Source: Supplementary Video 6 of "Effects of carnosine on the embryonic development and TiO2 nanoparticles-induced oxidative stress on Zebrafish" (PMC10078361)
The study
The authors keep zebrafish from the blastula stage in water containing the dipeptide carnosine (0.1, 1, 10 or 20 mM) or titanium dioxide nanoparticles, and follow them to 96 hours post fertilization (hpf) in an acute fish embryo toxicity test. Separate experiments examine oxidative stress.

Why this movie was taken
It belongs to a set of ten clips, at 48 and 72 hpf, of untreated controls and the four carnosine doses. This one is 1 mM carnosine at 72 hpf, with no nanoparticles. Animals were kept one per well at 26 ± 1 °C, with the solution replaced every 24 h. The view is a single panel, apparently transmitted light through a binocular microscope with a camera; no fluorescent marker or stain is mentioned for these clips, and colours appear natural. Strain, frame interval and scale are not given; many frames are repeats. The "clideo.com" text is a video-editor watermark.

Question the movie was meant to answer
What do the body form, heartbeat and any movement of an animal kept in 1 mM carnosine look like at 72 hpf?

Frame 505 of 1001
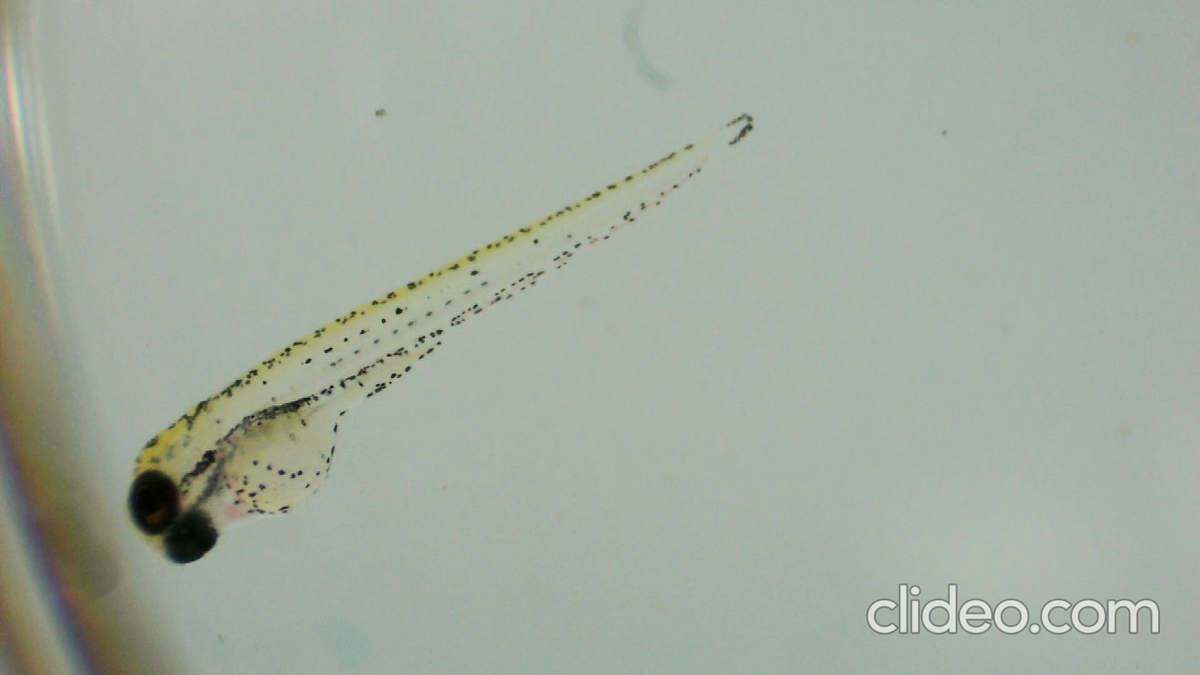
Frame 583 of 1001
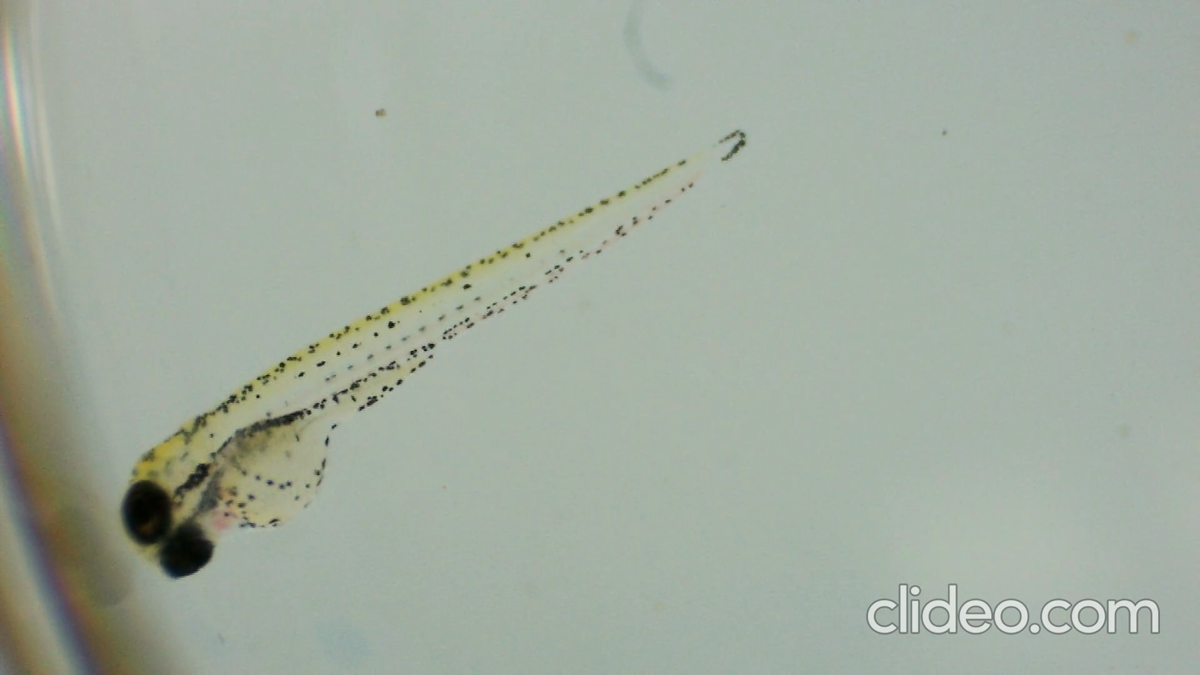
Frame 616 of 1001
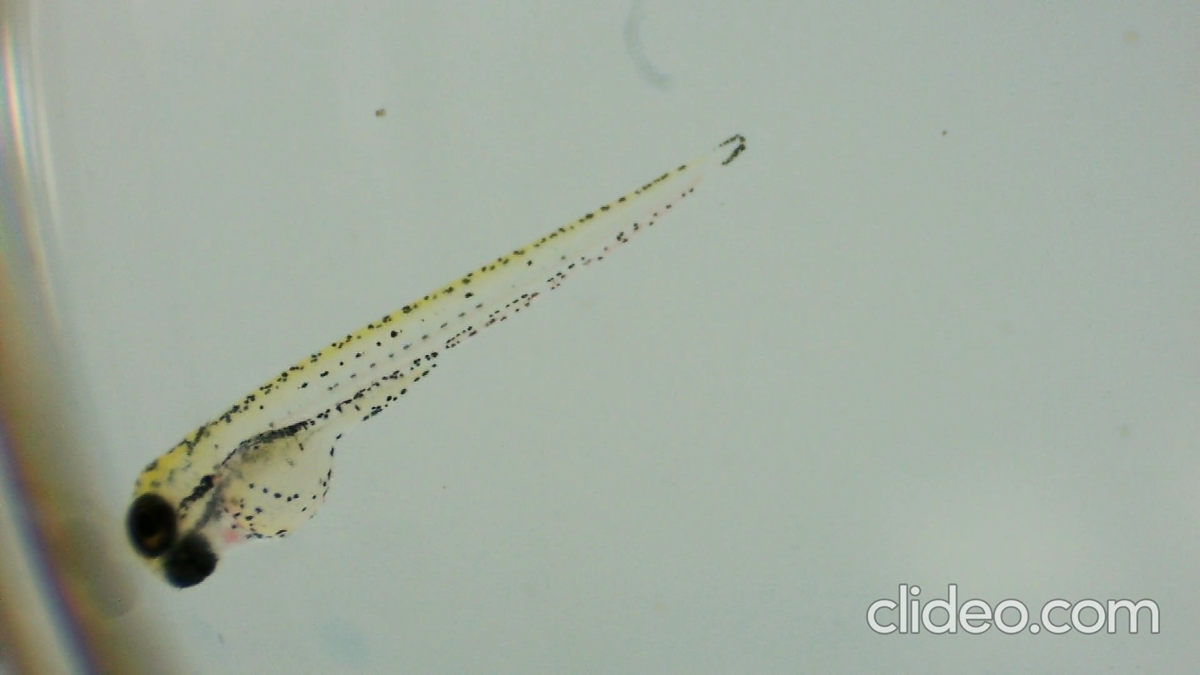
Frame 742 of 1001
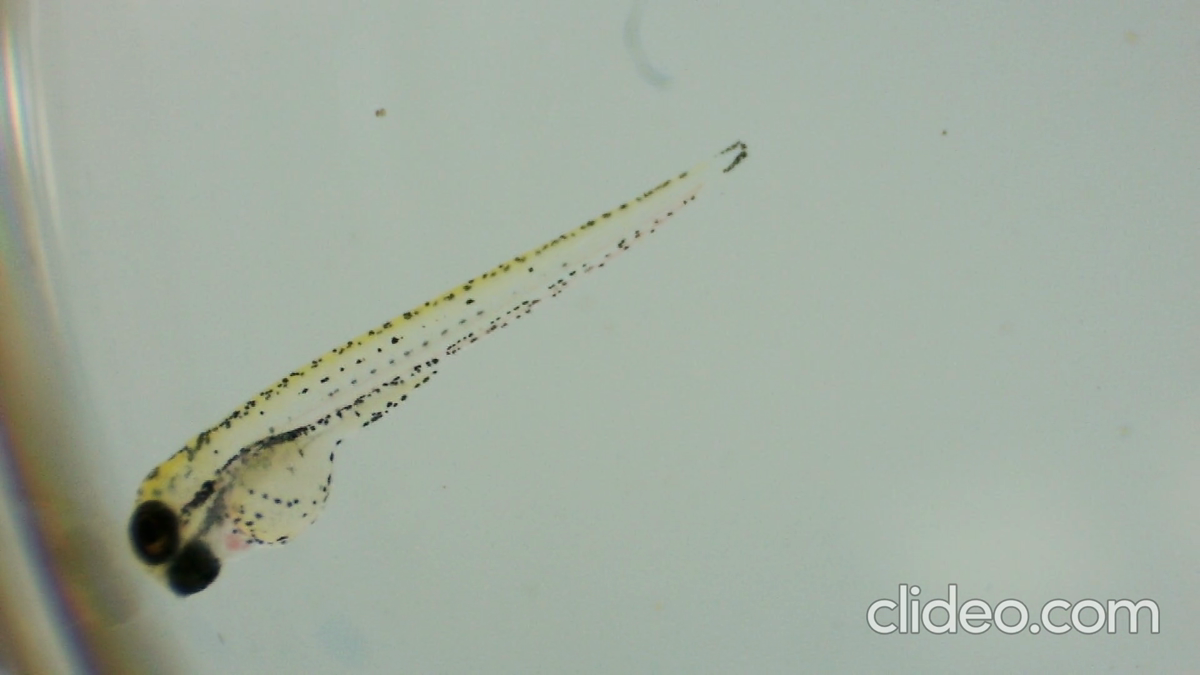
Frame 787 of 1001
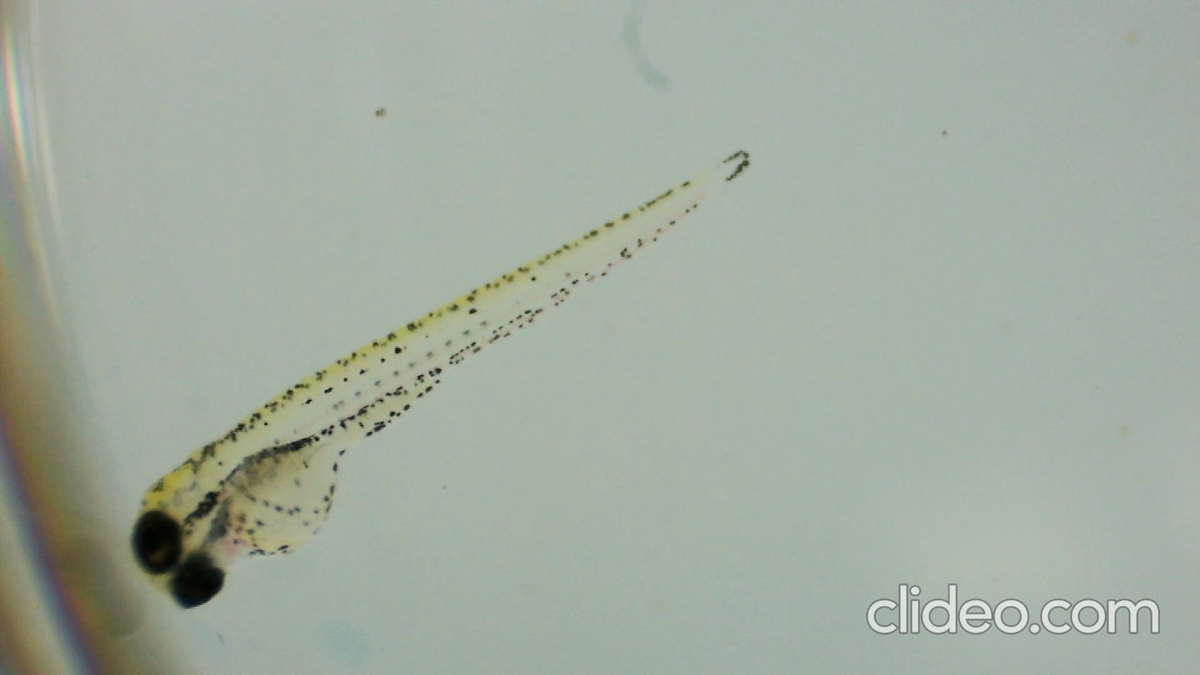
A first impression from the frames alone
Seven brief headward pushes, each with a roll that always goes the same way and reverses. Seen: after about 94 heartbeats without movement the larva makes pushes starting near frames 507, 548, 579, 609, 664, 740 and 784. In each one the far eye parts from the near eye and the yolk melanophores shift toward the back, then both return to the resting arrangement. Marks in the well stay fixed. The roll never goes the other way. Inference: a motor act, either small trunk contractions seen edge-on or strokes of an unresolved pectoral fin. One-sided roll could come from one-sided drive or from floor contact blocking the opposite roll. If the heart beats near the published 72 hpf rate, a frame lasts roughly 65 ms. Fast tail beats would then be undersampled as well as edge-on, so a straight outline is weak evidence against swimming contractions. A local water disturbance remains possible.

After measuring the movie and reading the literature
Side-lying larva rocks belly-to-camera with each small push
A newly hatched zebrafish lying on its flank by the well wall made seven small moves, each with a brief roll of its belly toward the camera that then relaxed, and one other larva showing its opposite flank rolled the same way relative to the camera, which argues against a fixed left or right bias but leaves the cause of the roll untested.

What cannot be tested comes first. There is no anaesthetised animal, side view or fast film, and the viewing side is not stated, so the driver of these movements and the cause of the roll remain inferred.

What is seen is clear. For the first half of the clip the larva lies still on its flank near the well wall. It then makes seven short movements. In 7 of 7, yolk pigment slides toward the back and the second eye comes further into view, so the belly turns toward the camera; both then return to rest. The roll index reaches 4-21 px against noise of 0.11 px. Floor specks stay put.

'Headward push' needs correcting. Onsets are headward by 2-5 px, but most displacement is belly-ward as the roll relaxes: 49 px against 21 px in total. Larger rolls went with larger belly-ward steps in this animal (r = 0.86, seven pulses), but Video 10 showed no such drift, with net movement of 71 px headward and almost none belly-ward.

Video 10 (20 mM, 72 hpf) is the useful comparison. That larva shows its opposite flank, and 12 of 12 detected pulses again turn the belly toward the camera. In body coordinates its roll is the mirror image, which argues against a shared left or right bias. With two larvae, individual handedness remains possible, and an unmirrored clip is assumed. The repeat is imperfect: its late pulses begin with a small tailward dip, its first pulses do not relax fully, and its resting roll drifts.

Weak swimming by a fish lying against a surface is the likeliest driver. Trunk and caudal detail softens at onset relative to recovery (about 0.95 against 1.06-1.09), but the tail tip does not soften (1.01), which counts against simple tail beating. The control larva shows trunk blur with a nearly still head. Pectoral fins are less likely on published evidence. Righting cannot be excluded.

The roll pulses appear in 1 of 5 other movies opened, so no dose or general claim is made. The paper's text, as read, and Figures 1 and 2 do not treat movement; Figure 3, body length by its caption, was not opened. The nearest known work, PMC10006170, describes correction of imposed roll tilt in larvae. What is left as new is a small description in two side-lying animals, of modest interest.

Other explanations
1. Fixed one-sided motor drive (about 8%). For: 7 of 7 pulses in one larva, 12 of 12 in the other. Against: the two larvae are mirror images in body coordinates. Individual handedness is not excluded with n = 2.
2. Pectoral-fin stroke (about 7%). For: fins unresolved, tail tip does not soften. Against: PMC4097112 says larval fins contribute to neither thrust nor roll/yaw stability in slow swimming; not tested there in larvae lying on a floor.
3. Posture-directed righting attempt (about 12%). For: sign follows posture in 2 of 2 larvae; PMC10006170 says larvae can recover from roll tilt by swimming. Against or open: seen from above, the roll is away from dorsal-up; seen from below, toward it. It always relaxes.
4. Water disturbance (about 3%). No free tracer to exclude it. Against: long quiet period, headward onset in Video 6, repeat in another well.
5. Stage motion, splice or codec artefact (under 1%). Specks fixed; the same tracking does detect a true jolt in Video 4 near frame 121.

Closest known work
Nearest, PMC10006170 (opened in passages): larvae correct imposed roll tilt by swimming or a slight body bend; with the swim bladder deflated, mostly not by the bend. Same: larval roll and body mechanics. Differs: imposed tilt, corrective, not side-lying larvae at 72 hpf.
PMC4097112 (opened in passages): larval pectoral fins contribute to neither thrust nor roll/yaw stability in slow swimming.
PMC10281257 (opened in passages) and PMC8625531 (opened in passages): larvae before or around swim bladder inflation; no roll pulses in the passages read.
PMC7054361 (abstract only): left/right motor bias in larvae.
Left as new: only the description of reversible roll pulses with mirrored sign in two side-lying larvae. Not found in six title-and-abstract searches, which is weak evidence of absence.

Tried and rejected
- First tracking boxes had a 62 px vertical error; 'tail', 'speck' and 'background' tracks in a check are invalid and were redone.
- Frame-difference spikes every ~250 frames are codec keyframes.
- Video 4 event at frame 121 is a jolt: speck moves too.
- Projected shortening is only 1-2 px transiently and confounded with roll and pitch.
- Tail-tip sharpness as a test of tail beating: no drop at onset.
- Belly-ward stepping as a general feature: failed in Video 10.
- Sliding along the wall: eye path slope 0.41 after frame 620, wall-patch slope 0.46, compatible, but wall tangent not fitted.
- Peaks in Video 10 were detected by prominence of at least 1 px on the belly-to-camera side; smaller pulses and slow drift the other way are not counted.
- No dose claim: one larva per dose.

